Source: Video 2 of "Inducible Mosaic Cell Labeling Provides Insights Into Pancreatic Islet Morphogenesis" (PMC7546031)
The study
The authors build transgenic tools to label scattered endocrine cells in the pancreas of living, anaesthetised zebrafish larvae, and use confocal microscopy to study cell shape and behaviour while secondary islets form.

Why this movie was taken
It is an example from the "isolated" category (isolated or loosely assembled cells), for comparison with cells inside clusters of four or more. Larvae are pax6b:GFP; nd:Gal4ER; UAS:LifeActTdT. A Notch inhibitor at 4 days post fertilization triggered early endocrine differentiation; tamoxifen then switched on LifeActTdT in a subset of these cells. Green (pax6b:GFP) marks all endocrine cells; red (LifeActTdT) labels actin in the switched-on cell. One panel: a two-colour opening image gives the context, then only the LifeActTdT channel is shown, in gray. Frames are maximum projections of confocal stacks, 2 min apart; the clock reads 18 min at the end. No scale bar is visible in the first and last frames.

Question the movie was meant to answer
What do the shape and outline of a single isolated secondary islet cell do over about 20 min?

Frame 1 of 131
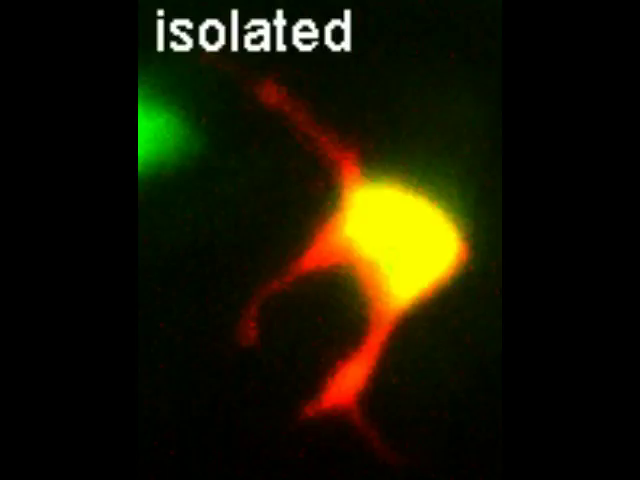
This is a newly differentiated endocrine cell in the pancreas of a zebrafish larva, sitting apart from any cluster and extended into several long processes. In zebrafish, Notch signalling holds progenitors along the pancreatic ducts undifferentiated. Blocking it at 4 days releases them early into the endocrine lineage, and the new cells must then gather into secondary islets. Shape change of this kind depends on actin: filaments polymerising against the membrane push protrusions out, while actomyosin contraction can pull them back or draw the body along.

The cell's compact body carries both pax6b:GFP, confirming endocrine identity, and LifeActTdT, which binds filamentous actin. Three processes leave it, seen mainly through LifeActTdT. One is long and thin and runs toward the side where a neighbouring endocrine cell lies; one curves to a slightly swollen tip; the thickest widens and then forks into a short spike and a fine branch. That neighbour has GFP but no visible LifeActTdT, as expected from mosaic switching, so the processes can be assigned to this one cell.

The cell is therefore strongly multipolar, with no single obvious front. Probably it is probing its surroundings for partners or substrate, but one frame cannot show which processes are growing, retracting or anchored. The time series tests that.

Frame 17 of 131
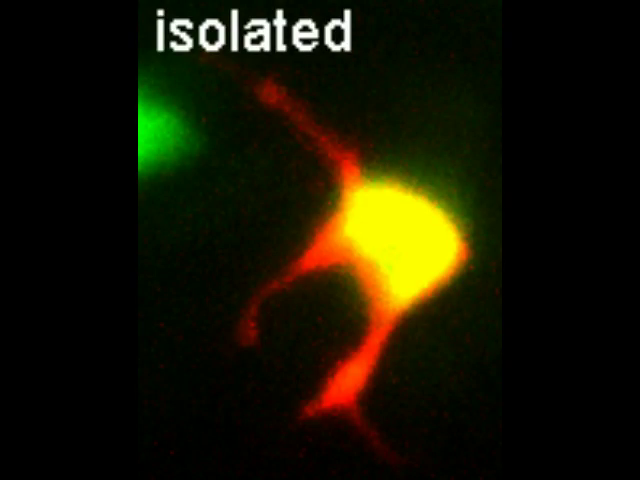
The cell shows no change in this interval: its body, all three processes and the fine branches at the fork keep the same outline, and the unlabelled neighbour stays where it was. This is almost certainly the single two-colour opening image held on screen, so little or no biological time has passed. The stillness therefore says nothing about whether the processes are anchored or whether their actin is turning over. Actin-driven protrusions commonly remodel within minutes, so the 2-min LifeActTdT series is what can test that here.

One limit matters for reading that series. Both markers are saturated in the cell body, so cortical actin cannot be told apart there from LifeActTdT in the cytoplasm. The thin processes, where the signal is below saturation, are the better places to judge growth, retraction or actin redistribution.

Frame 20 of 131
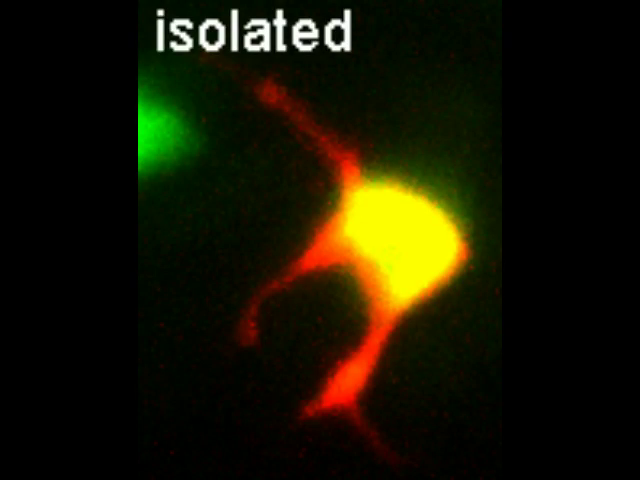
The cell again holds exactly the same shape, with every process tip, the fork and the unlabelled neighbour in place, so this is still the held opening image and gives no information about how fast its actin remodels.

The held image does refine one earlier point. I described the cell as having no obvious front, but its protrusions are unevenly spread. The long thin process and the curved one each point within about 40° of the direction to the neighbour, one on either side, while the thickest runs roughly at right angles to that line and its fine branch heads slightly away from it. The surface opposite the neighbour is rounded, with no visible protrusion. The cell is therefore multipolar but lopsided, which could mean that protrusion is weakly biased toward the neighbour. It could equally reflect where the surrounding tissue leaves room or offers something to grip, and a projection hides processes running in depth. If the bias is real, new extensions in the LifeActTdT series should leave the opposite surface bare.

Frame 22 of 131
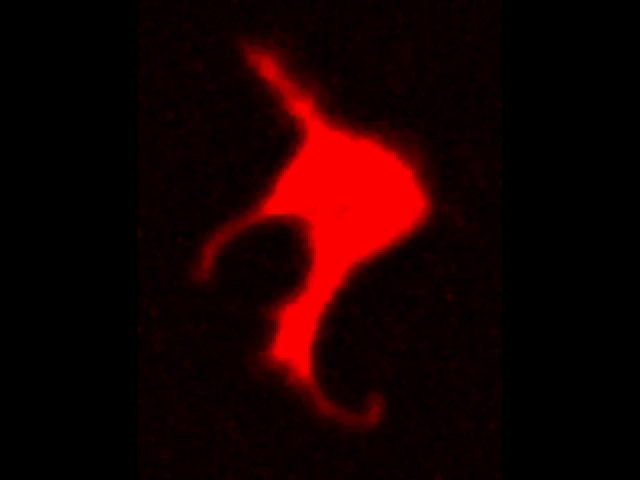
The cell has remodelled the ends of its processes while keeping its three-armed plan. This is now a LifeActTdT-only image, recorded an unknown time after the two-colour one, so no rate can be taken from the comparison. The process that ran toward the neighbour has lost its faint far end and looks shorter, although the signal is displayed more strongly, so partial retraction is likely, unless the tip left the imaged depth. The curved process is almost unchanged. At the fork, the pointed spike has become a blunt, ragged edge, and the fine branch now bends into a hook. A very faint short nub also stands off the rounded surface, only just above background.

Local actin assembly and disassembly at the tips, on stable stalks, would explain this. The hook may mean the branch is flexible or follows an unlabelled surface. Because it curls away from the neighbour's side, and the rounded surface may not be bare, the idea of biased protrusion weakens. The whole cell's displacement could be drift or reframing, so it does not show migration.

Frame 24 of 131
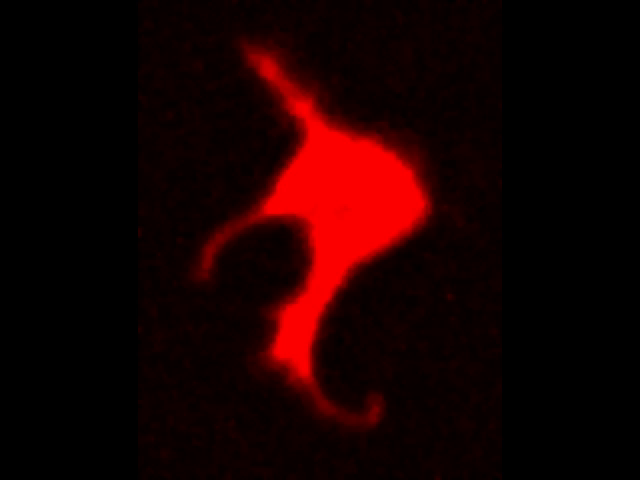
The cell shows no change over this interval: the shortened process toward the neighbour, the curved process, the ragged fork and the hooked branch all keep the same outline and LifeActTdT signal. This is one image held on screen, and no clock is visible, so it does not show that the processes are stable or anchored.

The held image does show that LifeActTdT is uneven along the process pointing to the neighbour's side, with a brighter stretch near its tip and another near its base. These could be local accumulations of filamentous actin, or simply thicker parts holding more reporter. If they are actin being assembled or contracting, they should shift or fade as that process extends or shortens; thickenings of a stable stalk should persist.

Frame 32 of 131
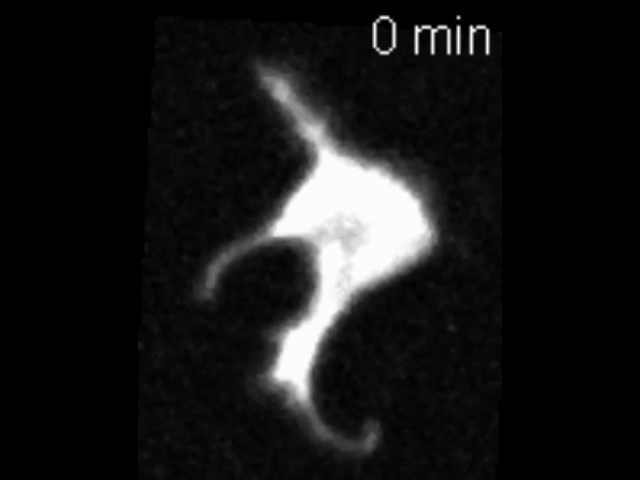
The cell has not visibly remodelled: this is the true start of the series at 0 min, and its body, three processes, ragged fork and hooked branch match the preceding LifeActTdT still once that image is turned by about 3° and shifted. The shift and tilt come with a tilted image border, so they reflect image alignment rather than migration. The still is therefore this same time point, which places the tip changes seen since the two-colour image before the clock started. The two brighter stretches in the process pointing to the neighbour's side persist, but with no time elapsed that cannot tell actin accumulation from thickness. The very faint nub on the rounded surface is present too.

The gray display reveals an irregular patch of weaker LifeActTdT in the body, reaching toward the base of the thick process, so saturation is not quite complete there, as I had implied. It may be a region poorer in reporter, perhaps around an organelle, but a projection cannot identify it. This three-armed shape, with its faint nub, is the baseline for the next 18 min.

Because the images have been realigned, the cell's own travel cannot be read directly from its place in the frame.

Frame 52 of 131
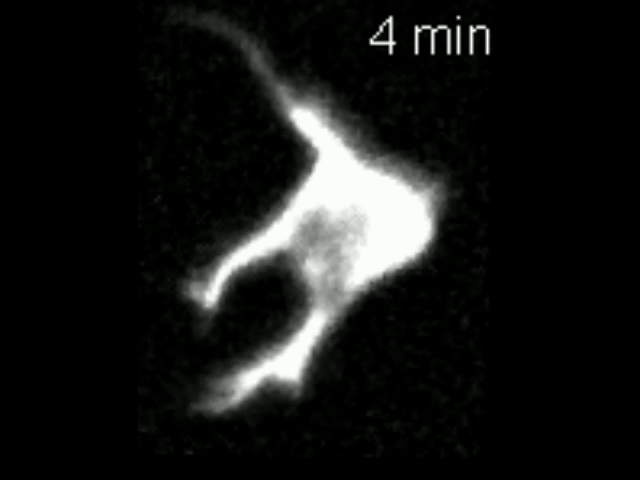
The cell is redistributing its protrusions within minutes, growing some while withdrawing others. The rounded surface opposite the three processes takes part: its faint nub at 0 min is a clear short protrusion at 2 min and is gone by 4 min, when the shoulder beside it begins to sharpen. At the fork, the hooked branch shrank to a short spike by 2 min and is now a blunt corner. Meanwhile the ragged edge sent out a branch on the curved process's side, thin at first and then broader. The curved process gains a small tuft at its tip by 2 min, while the process toward the neighbour's side again carries a long, thin extension, unless that part has only returned to the imaged depth.

Actin assembly at the favoured tips, with disassembly or contraction in the hook and the opposite nub, would explain this. The bright stretch near the neighbour-side tip has gone by 2 min, so it was not a fixed thickening. My "stable stalks" idea was too strong, and protrusion from the rounded surface argues against a bias toward the neighbour.

The weak-signal patch more than doubles by 2 min, perhaps because actin or reporter-filled cytoplasm shifts outward, although changing depth could contribute. The display becomes more contrasted at 4 min, so brighter or thicker arms there are not firm evidence of more actin. The images are realigned, so body travel cannot be judged.

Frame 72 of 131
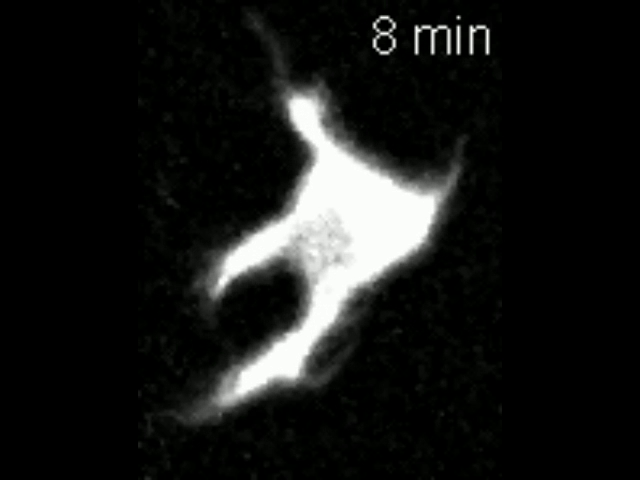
The cell is now building a lasting corner on its once-rounded surface. The shoulder opposite the three processes sharpens through 6 min to a point that carries a thin filament at 8 min. It lies closer to the neighbour-side process than the short protrusion that came and went there at 2 min, so this is a second, differently placed outgrowth and further evidence against protrusion confined to one half. The process toward the neighbour's side loses its long extension by 6 min, then bears a fine thread at a different angle at 8 min. This looks like withdrawal and renewed probing, although movement through depth could mimic it.

These threads resemble filopodia. In early zebrafish beta cells, filopodia extend and retract at about 3 µm/min [PMC5818004], so a thread could be replaced entirely between two of these images. At the fork, the surviving branch lengthens and tapers into a fine tip, while a faint loop appears beside the blunt corner, perhaps a thin membrane edge or curled filament. The thick process broadens at its base; the curved one lengthens by 6 min, then shortens and thickens by 8. The wider arms thus persist while their tips turn over within about 2 min.

The weak-signal patch shrinks and brightens as the arms thicken, undermining my suggestion that its enlargement reflected reporter moving outward.

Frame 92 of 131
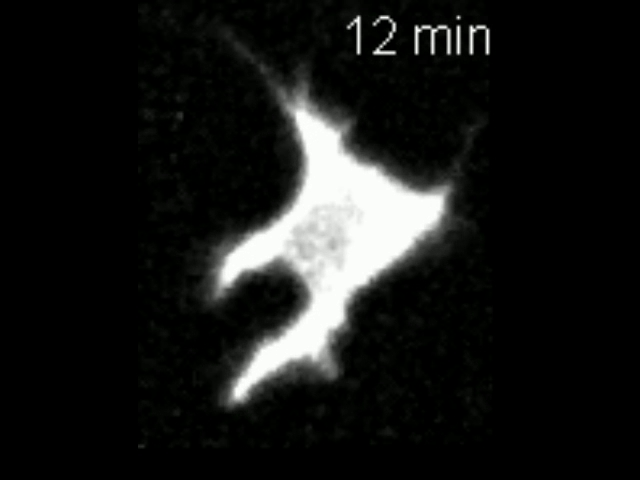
The cell keeps replacing its fine protrusions while its four-cornered form persists. On the neighbour-side process, the thread shrinks to a stub by 10 min. By 12 min a long thread emerges at a flatter angle beside a short second spike, while the knobbed end broadens into a tapering cone. This second loss and return fits repeated filopodium-like probing, although movement through depth remains possible. The formerly smooth side keeps its point, and its faint filament shortens at 10 min and is longest at 12, so protrusion there has lasted several minutes.

The wider arms are less constant than I suggested: the curved process thins and lengthens by 10 min, then is shorter and thicker by 12 min. The forked process stays fully extended at 10 min, now thick almost to its end, and only then draws back by about a sixth by 12 min. The faint loop has gone by 10 min, and as the arm shortens a blunt spur grows near the same corner. Local actin assembly there, with disassembly or contraction at the tip, would explain this.

The weak-signal patch varies but stays near the same arm bases, so it may mark the nucleus.

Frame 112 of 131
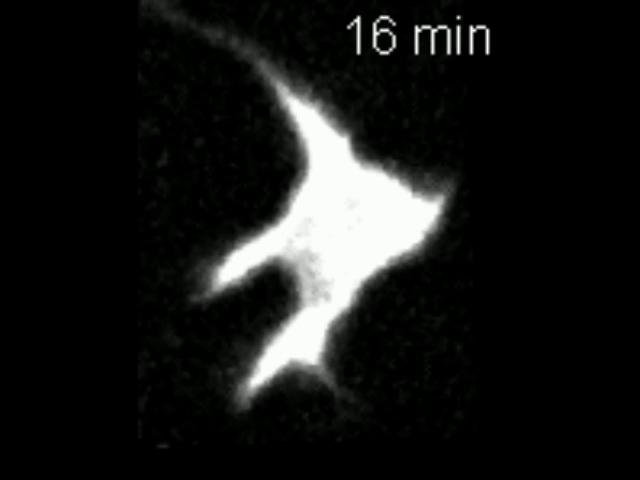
The cell is now consolidating one protrusion while its other fine ones keep changing. The thread on the neighbour-side process, earlier lost and regrown, becomes a curved strand by 14 min that can be followed to the edge of the imaged field. By 16 min its near part is richer in LifeActTdT and joins a smoothly tapering base. Probably more actin filaments and cytoplasm have entered it: in other nascent zebrafish islet cells, narrow filopodia turn into broader connections as cytoplasm shifts into them [PMC5818004]. Tip adhesion could be what stabilises it, but neither its end nor the GFP neighbour is shown, so contact cannot be judged.

Meanwhile the short spike beside it fades, a side spur appears at 14 min and is reduced to a bump by 16, and the filament on the formerly smooth side shortens to a stub. At the fork, the blunt spur sharpens into a straight spike, then becomes a fainter thread with a broader base. The curved process straightens into a thick arm with a fine tip at 14 min, which has shortened by 16.

The weak-signal patch shrinks to a remnant and then a strip between two arm bases, weakening my nucleus suggestion; it may simply be a thin region below saturation.

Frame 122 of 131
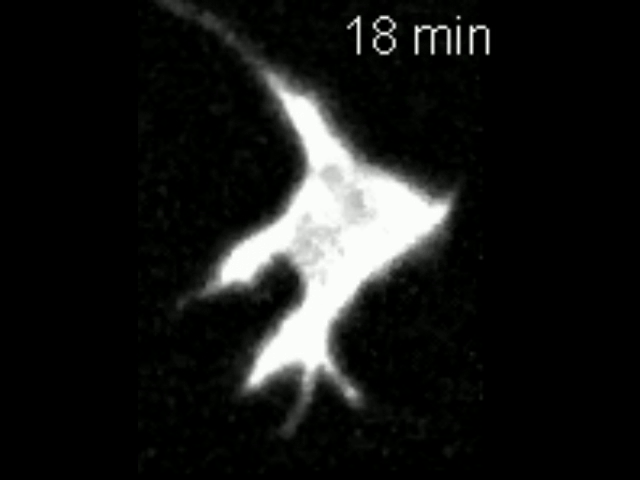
The cell is extending new filopodium-like protrusions on two arms while holding and further filling its long neighbour-side strand. At the fork, a thin process with a faintly swollen end has appeared between the two existing projections within 2 min. The faint thread beside it is now better defined and brighter in LifeActTdT, with a bright tip, while the older branch shortens slightly. The curved process again extends a fine thread and bulges along its underside. Local actin assembly would explain the new extensions, although threads moving into the imaged depth could add to them.

The neighbour-side strand has now lasted about 6 min and still leaves the field. The process narrows close to the body but widens further out, and the strand just beyond is brighter, so actin or cytoplasm probably continues to move outward into it. The four-cornered form persists, which fits probing without a switch to a single front; net migration cannot be judged, because the images have been realigned on the cell.

Weak-signal areas now include two rounded spots near that strand's base as well as the patch back at the other two arm bases, so my single thin strip was too simple; organelles excluding the reporter are possible, but saturation prevents identification.

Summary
Blocking Notch makes zebrafish pancreatic duct progenitors differentiate early into endocrine cells [PMC3798260], which must then gather into secondary islets; exploratory filopodia are thought to help them meet [PMC5818004]. This pax6b:GFP-positive cell stands alone with three actin-rich arms. LifeActTdT shows its fine tips remodelling, probably through local filament assembly, disassembly and contraction. At 0 min the fork carries a hooked branch, which is a spike by 2 min and a blunt corner by 4, while another branch grows nearby. The rounded surface opposite the arms also protrudes: a faint nub at 0 min is clear at 2 and gone by 4, and a separate corner then sharpens and bears a filament from 8 to 14 min, giving four corners. The process toward the neighbour's side loses its extension by 6 min, regrows a thread at 8, shortens at 10 and extends again at 12. That strand gains LifeActTdT and persists to 18 min, when new threads appear at the fork and curved arm. Broad arms persist, though they also change width and length. The images are realigned on the cell, so migration cannot be measured.

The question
The isolated cell keeps a branched shape and continually redraws its outline, extending and withdrawing fine protrusions on every side between successive 2-min images. Loss of the hook and the passing protrusion opposite it (frames 32–52), the new corner (frame 72), the regrown thread (frame 92), its filling (frame 112) and new threads (frame 122) show this. The movie answers the question clearly, in qualitative terms, for this cell. It only partly supports a general answer: it is one cell, saturation hides the cortex, projection can disguise movement in depth, and display contrast rises between 2 and 4 min. At the roughly 3 µm/min reported for filopodia of early beta cells [PMC5818004], a thread could also be withdrawn and replaced between images. It cannot by itself show how isolated cells differ from clustered ones.

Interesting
1. The neighbour-side thread lasts about 6 min. The filament on the once-rounded side and the spur-to-thread at the fork last about as long, so duration alone does not set it apart; its continued gain in LifeActTdT does. It may have adhered to a cell or matrix, but its end lies outside the field. Confidence in its persistence is high, in adhesion low. Wider imaging with a labelled neighbour and an adhesion reporter would test this.

2. The body edge between the neighbour-side arm and the formerly smooth side is domed at 0 min, straight or slightly concave by 4–6 min and most concave at about 12. Tension between anchored corners could pull it inward, or the cell may simply spread or rotate. Confidence in the shape change is high, in tension low to moderate. Cutting one arm by laser, or inhibiting myosin II, should relax the edge if tension holds it.

3. Weak-signal areas change shape, and two rounded spots appear near the long strand's base at 18 min. They could be organelles or vacuoles excluding reporter, or thin regions below saturation. Confidence is low. Unsaturated stacks with nuclear and membrane markers would distinguish these.

